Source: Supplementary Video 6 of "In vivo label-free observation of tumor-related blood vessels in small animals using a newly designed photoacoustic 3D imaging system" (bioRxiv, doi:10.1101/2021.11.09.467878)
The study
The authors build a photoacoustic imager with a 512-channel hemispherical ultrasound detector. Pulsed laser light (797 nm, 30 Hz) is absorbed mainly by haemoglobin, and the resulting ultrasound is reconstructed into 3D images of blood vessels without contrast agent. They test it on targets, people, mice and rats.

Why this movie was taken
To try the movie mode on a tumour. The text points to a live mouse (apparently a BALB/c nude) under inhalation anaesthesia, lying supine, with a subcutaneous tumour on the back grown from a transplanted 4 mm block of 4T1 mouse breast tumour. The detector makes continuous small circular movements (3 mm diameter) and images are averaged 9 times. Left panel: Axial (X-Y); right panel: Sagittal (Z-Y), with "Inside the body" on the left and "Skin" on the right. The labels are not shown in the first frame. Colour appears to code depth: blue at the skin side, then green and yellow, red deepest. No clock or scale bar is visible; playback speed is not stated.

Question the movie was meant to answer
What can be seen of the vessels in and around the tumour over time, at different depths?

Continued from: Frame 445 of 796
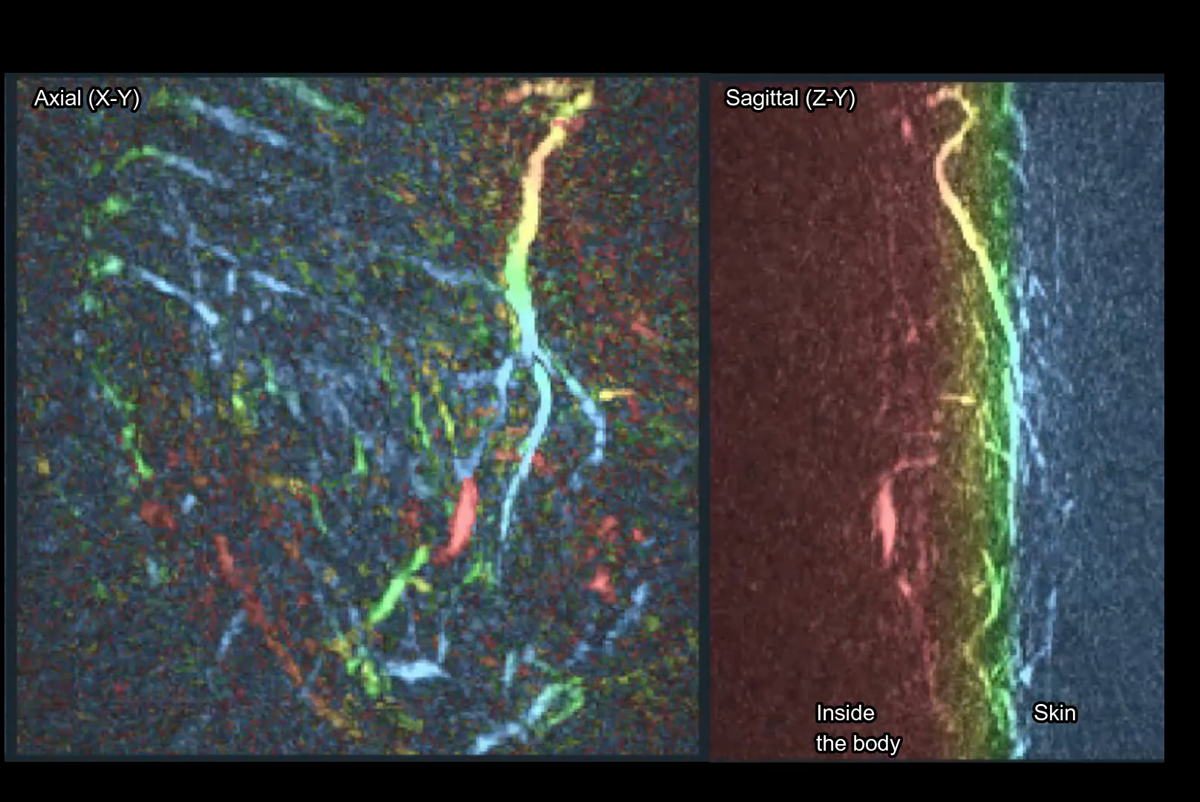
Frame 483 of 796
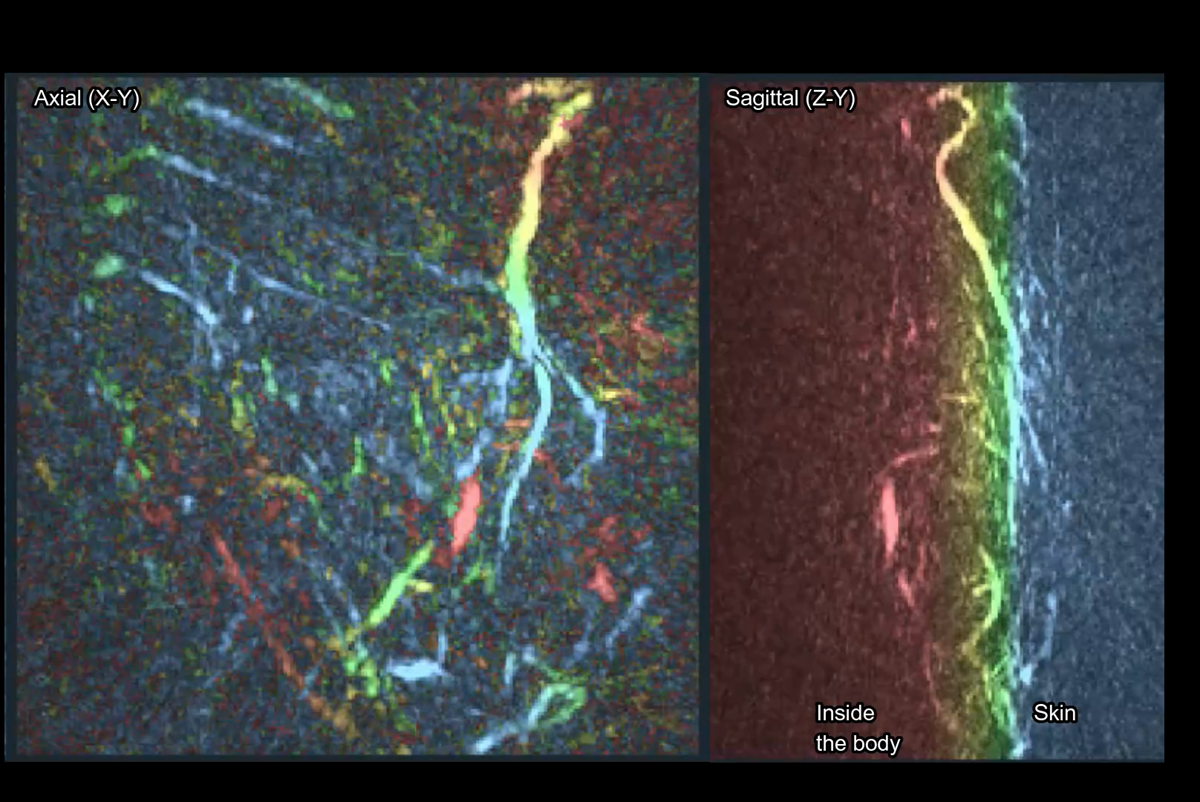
The deep vessels swing through half a cycle: the "arm" and its parallel neighbour are closest to the thick segment at about frame 457 and close to the far end at 483. They fade mid-swing and reappear together in a new position, so their shared flicker is largely movement rather than intermittent red-cell filling. The thick segment moves toward the skin by about a fifth of its width as the arm swings out, and the trunk makes a smaller shift the same way. Tissue being pressed toward the skin, as in a breath, would move several deep vessels together like this.

The larger vessels remain filled. The short vessel meeting the trunk above its fork can be traced, with faint gaps, back to a skin-side vessel far from the trunk; in Supplementary Video 5 the same course is nearly continuous, so the two are probably one long superficial vessel. The cross-layer vessel near the outer branch weakens, but such patchy dimming has reversed before.

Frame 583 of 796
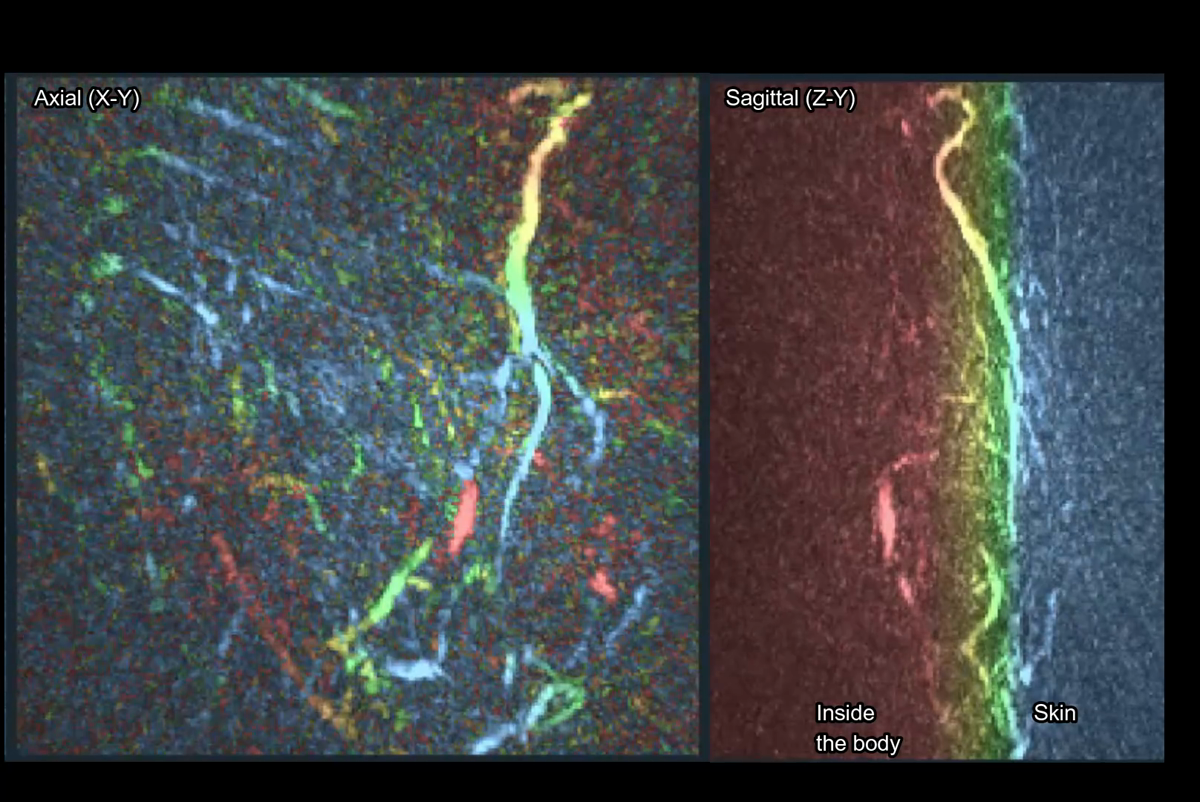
The deep "arm" completes more than a full cycle, out at about frame 495, in at about 533, out at about 569 and returning at 583. Its rhythm has barely changed, at roughly 75 frames per cycle, and its neighbour keeps step. The trunk, its fork and the thick deep segment keep their course and approximate calibre.

Fine vessels lose continuity late in the interval. The long superficial vessel shrinks back to a stub beside the trunk, the shallow branch above the deep segment weakens, and the deep oblique vessel becomes more broken. Arteriolar constriction could empty small vessels, but losses at several depths alongside a grainier background favour poorer detection.

A slender signal of intermediate depth hugs the trunk just above the fork and recurs in place. In the sagittal view, a curve beneath the trunk at about this level approaches the short cross-layer vessel. It may be a small companion vessel, since skin arteries and veins often run in pairs, but a reconstruction echo of the strong trunk could also produce it.

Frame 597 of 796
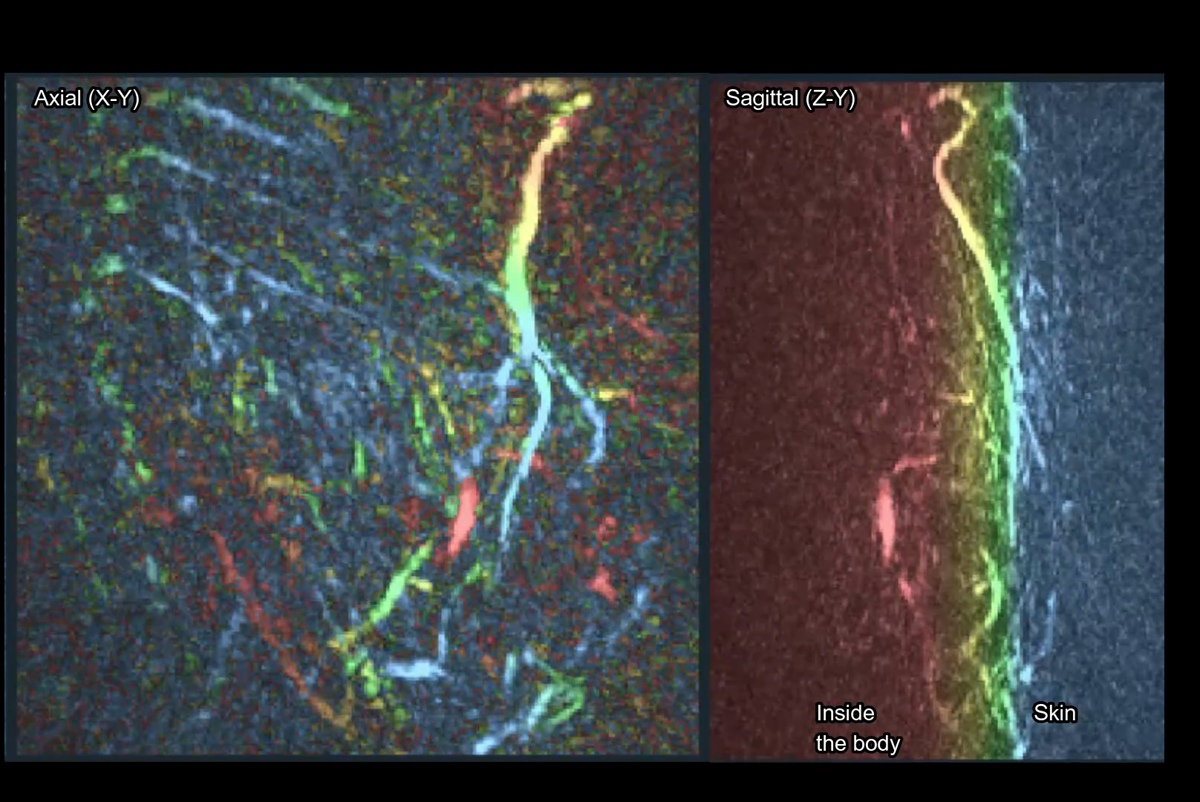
The deep "arm" slows as it nears the thick segment and becomes sharper and brighter, so its gain comes mainly from the end of a swing rather than from refilling. The major vessels keep their blood, and the trunk, its fork and the thick segment hold their calibre.

Many fine vessels become traceable again. The paired intermediate vessels beside the fork brighten, and the long thin superficial vessel and the deep oblique vessel become easier to follow, though the oblique one does not brighten. Arteriolar relaxation could refill small vessels, but recovery in the same places as background grain falls again favours better detection. The superficial vessel meeting the trunk recovers only partly.

The slender signal hugging the trunk instead fades, along with the sagittal curve beneath the trunk. This weakens the case for a companion vessel, though patchy detection could also hide one. Across the trunk from the paired vessels, a faint deep streak seen intermittently before is visible again, so it is probably a small vessel near the detection limit.

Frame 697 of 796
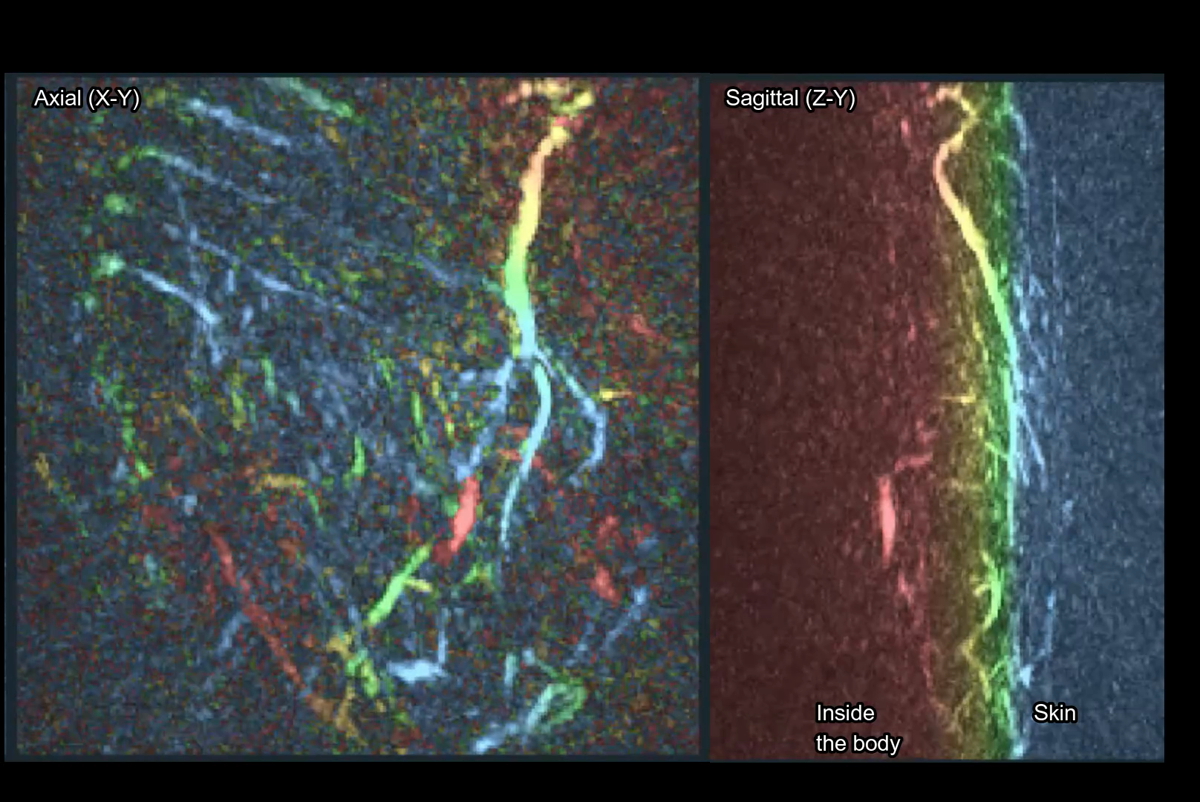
The deep vessels go through another full swing: the "arm" is closest to the thick segment at about frame 605, farthest at about 641, closest again at about 685 and leaving at 697, with its parallel neighbour in step. The trunk and its fork keep their calibre, and the thick segment rocks slightly in depth without a lasting change in width.

The intermediate vessel beyond the thick segment carries a short side stub, as it has throughout. From above it reaches that vessel, and in the sagittal view a matching spur meets it from the deeper side, so this is probably a true branch exchanging blood with deeper tissue.

The outer shallow branch becomes traceable around a faint hook at its end. A sagittal trace at its level slants skinward past the trunk, suggesting that this branch climbs toward the skin. The deep streak across the trunk fades to a patch while other deep vessels stay visible, so uneven detection is likelier than less red-cell filling at depth.

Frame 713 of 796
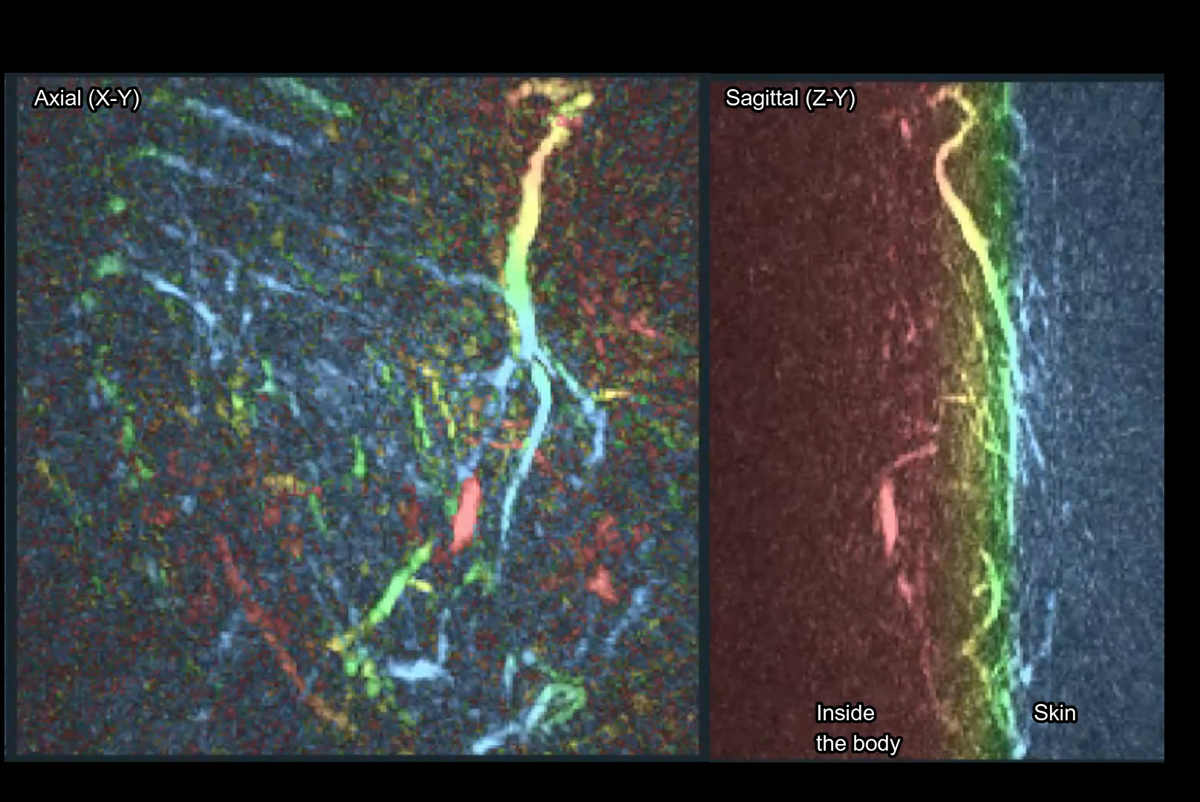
The deep "arm" makes a fast outward swing: between these frames it moves about one vessel width away from the thick segment and ends near its far turning point. There it slows and tightens from a ragged trace into a smooth, brighter sagittal curve. From above, the matching streak becomes a thin arch between the shallow branches and continues deeper beneath one of them. Its coherent movement in both views favours a real small vessel, although the neighbouring parallel streaks could still be echoes.

The larger vessels still hold their blood, with the trunk, its fork and the thick segment unchanged in calibre. The paired vessel nearer the trunk and the superficial stub above the fork become more continuous, and the sagittal curve beneath the trunk returns, so a companion vessel remains possible. Meanwhile, the shallow branch toward the deep segment becomes patchier and the outer branch's hook fades. Redistribution of red cells among small vessels could contribute, but similar reversals have occurred before, so uneven detection is likelier.

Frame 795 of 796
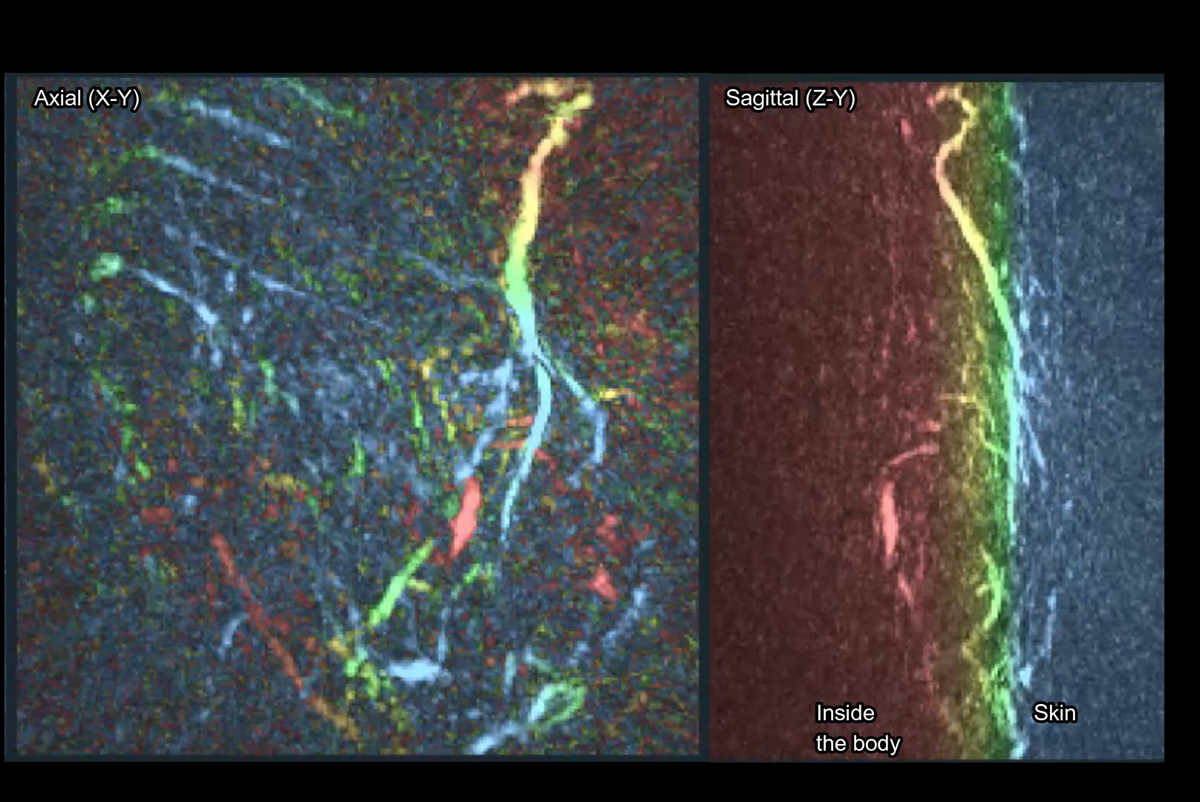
The deep "arm" swings in once more, to about frame 759, and is at its far end again in the last frames, so the rhythm continues to the end. The stacked streaks sharpen together there because the arm and its neighbour are slowest at the turn. Regular, unfading motion of deep vessels beneath nearly still shallow ones fits passive movement of the tissue, probably by breathing, better than vessels actively opening and closing.

The larger vessels end as they began, still filled along the same paths: the trunk, its fork and the thick deep segment show no lasting change in calibre. Blood volume in these vessels therefore seems stable, though flow speed and direction remain unmeasured.

The shallow branch leading toward the deep segment regains continuity, and the deep oblique vessel brightens. Meanwhile, the paired vessel nearer the trunk grows patchier and the sagittal curve beneath the trunk fades again, leaving the companion vessel unproven. These mixed, reversible changes still favour uneven detection. The trunk and branches can be placed over the tumour swelling by comparison with Supplementary Video 5, but which vessels enter it remains unresolved.

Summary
Red cells provide the contrast: their haemoglobin absorbs the pulses, so the movie maps blood-filled vessels at different depths. At 797 nm the signal reports mainly blood content, not oxygenation, flow speed or direction. A large trunk rises obliquely from the subcutis toward the skin and forks into narrower branches, with no lasting change in calibre from frame 1 to 795.

The main event lies deeper. A thin vessel beside the thick deep segment (the "arm") swings to and fro throughout, out at about frames 43, 119, 195, 269, 339, 419, 495, 569, 641 and 721 and in between them. One cycle takes about 75 frames (70–80), and each swing covers about 1.3 times the vessel's own width. A parallel streak keeps step, the thick segment rocks by up to about a fifth of its width, and the shallow branches hardly move. No clock is shown; if the file plays at 30 frames per second, the cycle is 2.5 s, matching the "about 2.5 seconds" the source gives beside this video.

Other fine vessels fade and return, most clearly around frames 147 and 583. Vessels at several depths weaken together as the background becomes grainier, so variable detection is likelier than constriction or refilling. No vessel growth was seen.

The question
Vessels from skin to deeper tissue can be followed repeatedly in a live mouse. Their behaviour differs with place: the trunk and shallow branches are steady, while the arm and its neighbours oscillate. The source titles this video as vascular oscillations deep within the tumour.

No tumour margin is visible here. The same network appears in Supplementary Video 5 over a photograph of the animal, where the trunk runs onto a dark reddish swelling, presumably the tumour, its branches spread over it, and the oscillating vessels lie at or beneath its edge. This makes tumour-associated vessels likely, but it does not show which ones enter the tumour, and no tumour-specific change in perfusion is resolved.

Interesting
1. What drives the oscillation? The displacement is clear; its cause is my inference. Breathing that pushes deep tissue toward the skin is the best guess, because the thick segment and trunk shift skinward as the arm swings out. At 2.5 s this would be 24 breaths per minute, slow compared with 75–97 per minute reported under isoflurane (PMC4858227), so anaesthesia would have to be deep. Myogenic vasomotion in mouse skin is slower, near 0.1 Hz (PMC6336806), and would change calibre rather than position. The detector's circular movement should have shifted shallow vessels too. A simultaneous breathing trace, ventilation at a different rate and a scan after death could test this.

2. The arm dims when it moves fast and brightens at the turns (frames 359 and 713), so apparent loss of blood can be motion smeared within averaged images. This is well supported; gating images to the motion would sharpen the vessel. The parallel streak keeps a fixed distance from the arm and could be a neighbouring vessel or a reconstruction echo; a changed detector position would separate these.

3. The trunk seems to serve the tumour region. It could be a feeding artery or a draining vein. Multi-wavelength oxygenation imaging, Doppler flow measurement and histology registered to the swelling could distinguish them.

